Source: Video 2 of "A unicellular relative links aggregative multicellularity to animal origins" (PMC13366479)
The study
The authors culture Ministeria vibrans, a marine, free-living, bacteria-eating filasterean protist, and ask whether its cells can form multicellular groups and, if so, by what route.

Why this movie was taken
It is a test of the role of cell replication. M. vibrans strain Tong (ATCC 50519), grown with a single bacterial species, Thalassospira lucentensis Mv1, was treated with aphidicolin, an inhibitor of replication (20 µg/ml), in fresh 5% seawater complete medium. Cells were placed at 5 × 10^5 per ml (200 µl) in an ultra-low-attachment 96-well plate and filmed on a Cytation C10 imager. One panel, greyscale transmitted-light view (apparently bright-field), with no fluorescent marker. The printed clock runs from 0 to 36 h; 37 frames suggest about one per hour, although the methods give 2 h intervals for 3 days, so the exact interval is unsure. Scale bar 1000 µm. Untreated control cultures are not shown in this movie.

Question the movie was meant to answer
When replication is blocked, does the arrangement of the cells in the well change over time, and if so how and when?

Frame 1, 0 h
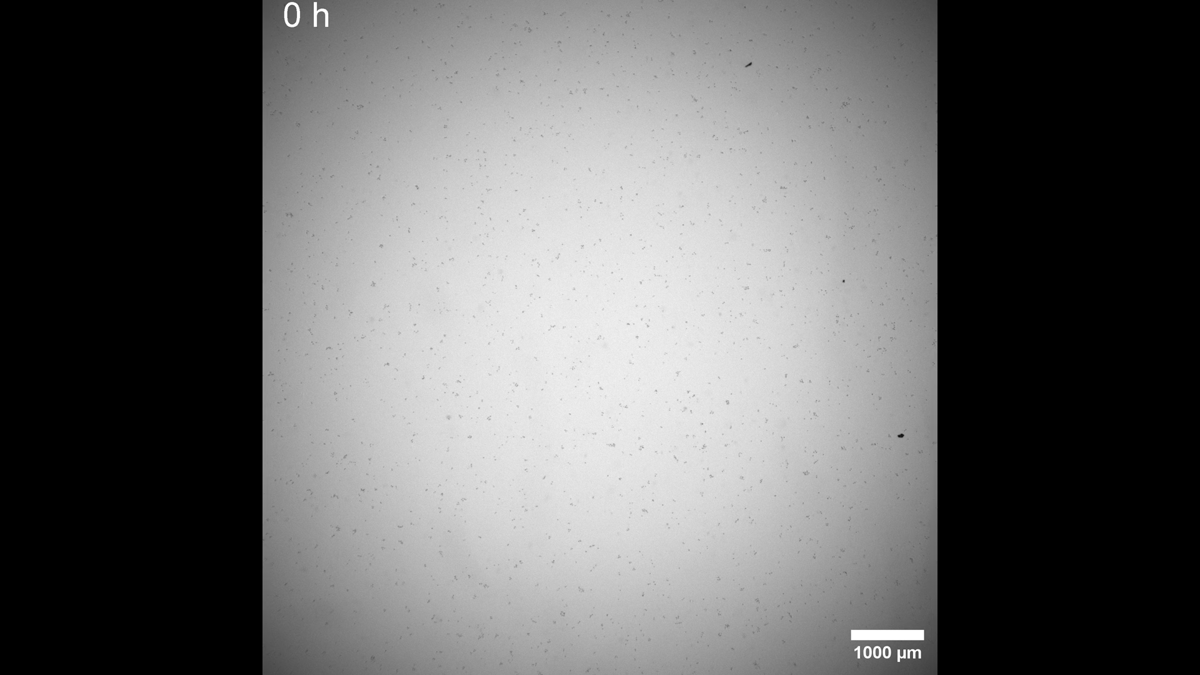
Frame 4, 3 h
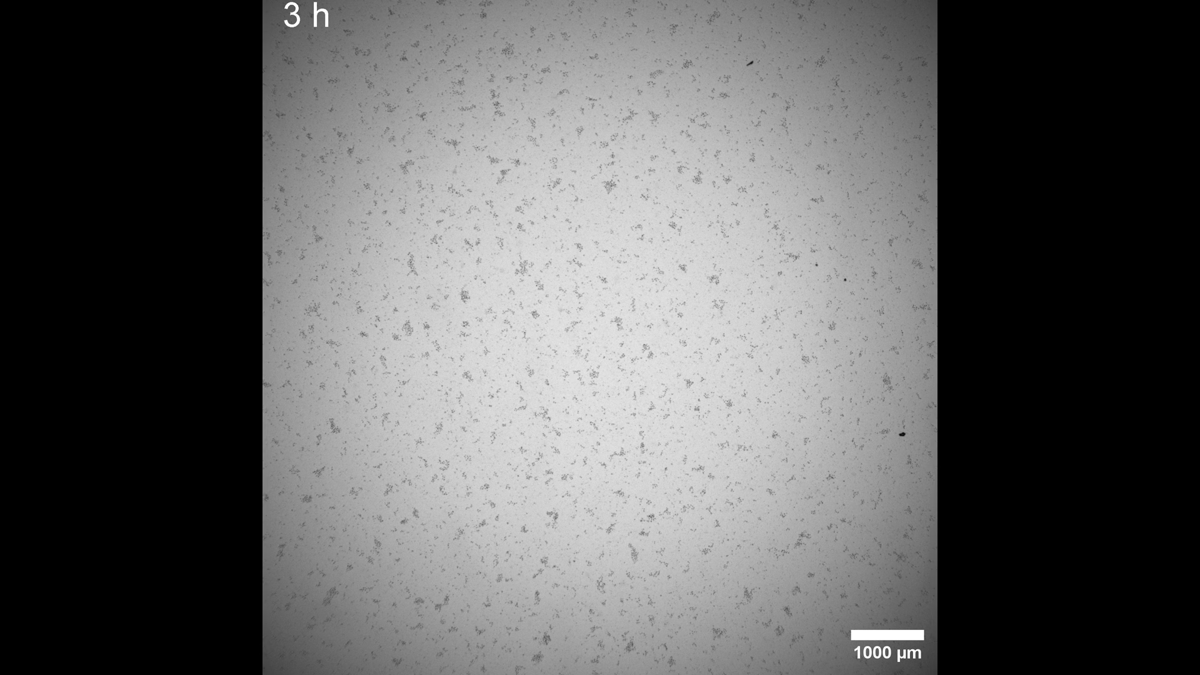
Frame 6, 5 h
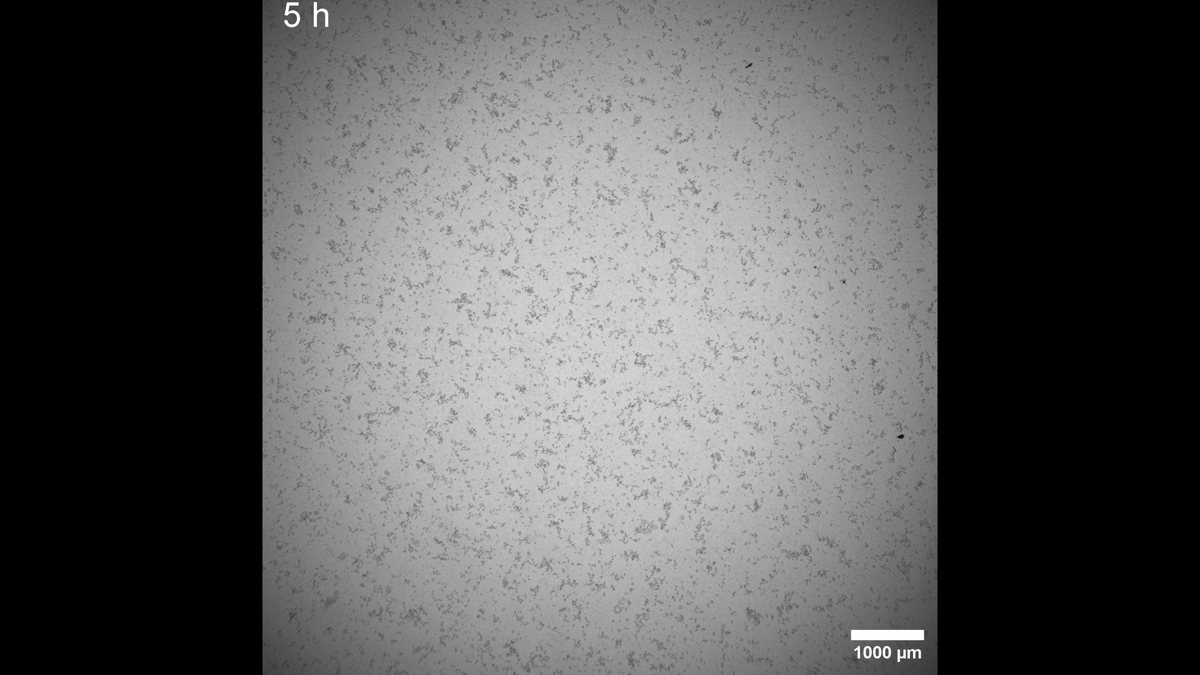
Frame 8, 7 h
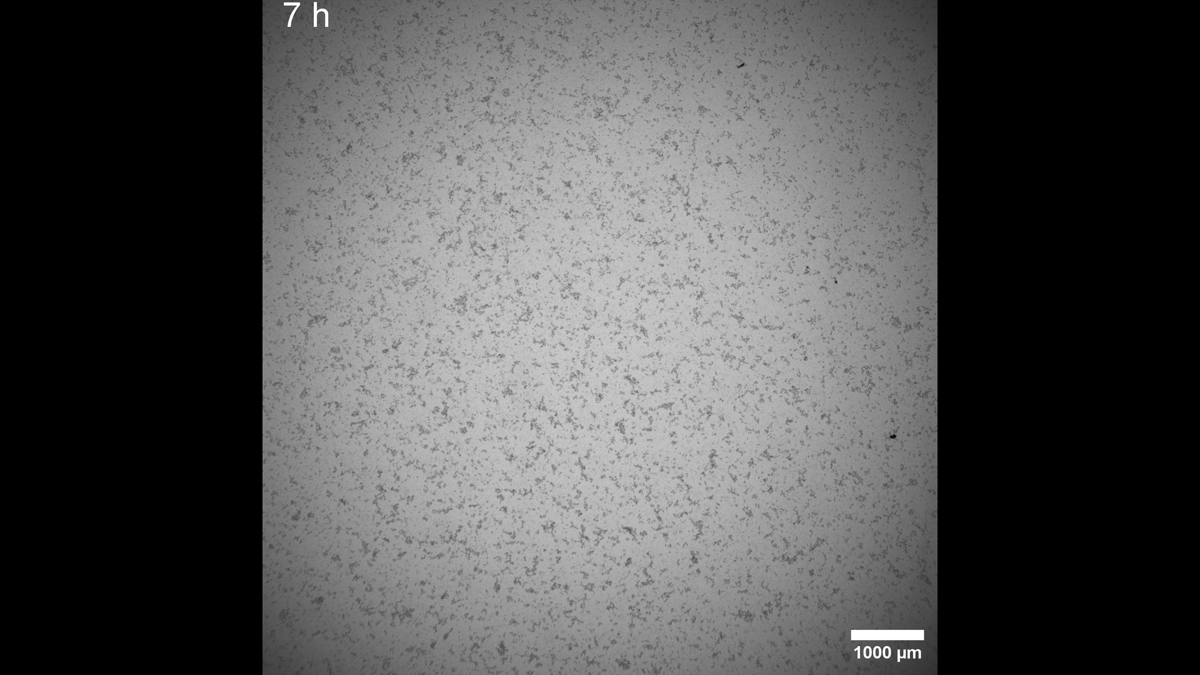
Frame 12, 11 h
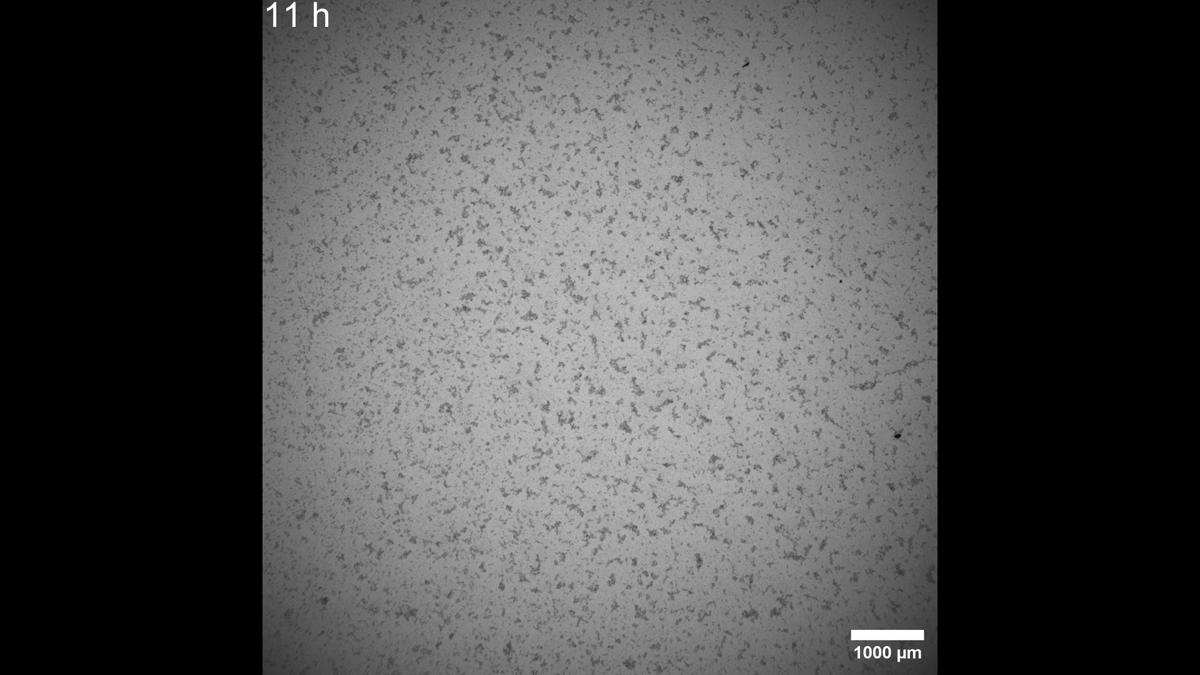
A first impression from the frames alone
Dispersed cells become large multicellular clumps under a replication inhibitor, without net growth in covered area after about 13 h. Seen: separate specks become small clumps by 3-5 h and then, mainly by neighbours joining, fewer and larger clumps by 26-31 h. Covered area peaks near 22% at 13 h and falls later. Known: aphidicolin blocks eukaryotic replicative polymerases, and Capsaspora aggregates under it. Inference: existing cells meet and adhere, so group formation in this filasterean does not need continued division. The clump count falls while total area does not rise, which is the signature of aggregation and not of clonal growth.

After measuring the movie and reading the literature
Protist cells clump together even without dividing
When DNA replication is blocked, single cells of a close relative of animals still gather into clumps, as the source paper itself reports from this movie; in the one treated well shown, most of the final clumping follows a sudden rearrangement at about 20 hours.

Ministeria vibrans was kept from copying its DNA and its cells still assembled into clumps. The first reader saw this correctly, and the paper says the same about this movie. It rests here on one treated well. No label or cell count exists for that well, no cell was tracked, and I could not view the figure images, only their legends.

Covered area under the drug reaches about 22% at 11-13 h and ends near 15% at 36 h; clump number falls from 859 at 13 h to 303 at 31 h. Fewer, larger clumps without more material is what joining gives. But 'no growth in area' is not robust: at a stricter threshold area rises from 7.9 to 10.7% between 13 and 26 h. The fall in clump number survives.

The decisive comparison is the untreated movies. Until about 20 h the treated and untreated Tong wells look alike, and the untreated one gains no area from 10 to 20 h either, so flat area alone proves little. Afterwards they part. Integrated darkness rises 2.6-fold from 20 to 36 h and 5.6-fold by 72 h without drug, and falls with it. The measure therefore detects growth, in 2 of 2 untreated movies measured. Division is dispensable for starting clumps; without it they stay smaller and looser through 36 h. A referee noted the reduced size too.

The early rise in area is probably settling: grains increase about tenfold in 7-10 h with or without drug. The scale bar implies a field wider than the well and is probably wrong.

The joining is not steady. From 10 to 19 h the treated pattern changes little; in the next hour it becomes no more recognisable than a distant frame. A similar step occurs in both untreated movies where it can be measured, near the time the background stops darkening. There it is graded in space, but sharpness also jumps, so focus or disturbance is not excluded; in the treated well sharpness barely changes and no front is clear. The drop in clump number at this step disappears at the strictest threshold. That bacteria hold and then release the cells is speculation, and the paper places the bacterial drop after large aggregates form.

The central claim is in the source paper, and Capsaspora was shown in 2013 to aggregate under aphidicolin, with two-colour mixing. Only the sudden onset may be worth following up.

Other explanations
(a) Residual division builds the clumps: 0.06. For: area at the strict threshold rises from 13 to 26 h; counts in this well not shown. Against: integrated OD does not rise after 20 h, while untreated wells rise several-fold.
(b) Clumps are mostly bacteria: 0.05. For: bacteria are not expected to be blocked by the drug; background darkens 194 to 135 by 19 h then brightens; biofilm is reported inside aggregates. Against: by eye clumps resolve into the same grains as the first specks.
(c) Settling and passive contact: likely for much of the first 8 h (0.7 for that phase); does not explain merging after 20 h.
(d) The 20 h step is a refocus or handling disturbance: 0.25 for the step only. For: whole treated field changes within one frame; centre sharpness jumps in untreated movies (7.18 to 10.20 at 19-20 h; L27 3.91 to 10.99 at 16-18 h). Against: treated sharpness hardly changes (9.08 to 8.19), so refocus alone does not fit there; no rigid shift explains it; in both untreated movies the change is spatially graded, though a focus tilt could mimic part of this; clumps keep merging afterwards.
(e) Compaction in depth hides growth: 0.05; OD should then rise, and does not.

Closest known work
Nearest: PMC13366479 (source, opened): same organism, experiment, movie and conclusion; nothing of the central claim is left as new. PMC3870316 (opened at keyword passages): Capsaspora aggregates form with aphidicolin or hydroxyurea and two-colour mixing gives dual-colour clusters; different species and inducer, aggregates shown at the endpoint. PMC13171883 (keyword search for aphidicolin/division/proliferat, no match): lipid-induced Capsaspora aggregation. Searches on choanoflagellates and on bacteria-linked onset returned nothing closer. Left as possibly new: only the sudden rearrangement.

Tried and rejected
Percentile-background segmentation gave about 45% cover at 0 h and was dropped. Rigid stage shift as the cause of the 20 h step was rejected by block matching. Video 1 shows each hourly image twice (correlation 1.00 on each half-hour step), so its real sampling is hourly; no such repeats in the treated movie. Flat area alone as a signature of aggregation was rejected: untreated Video 1 falls from 20.3 to 15.6% between 10 and 20 h, and it is threshold-dependent. My earlier statement that the 19-20 h clump-number drop holds at all thresholds was wrong and is withdrawn. Absolute sizes not given because of the scale bar. Video 7 correlations abandoned.

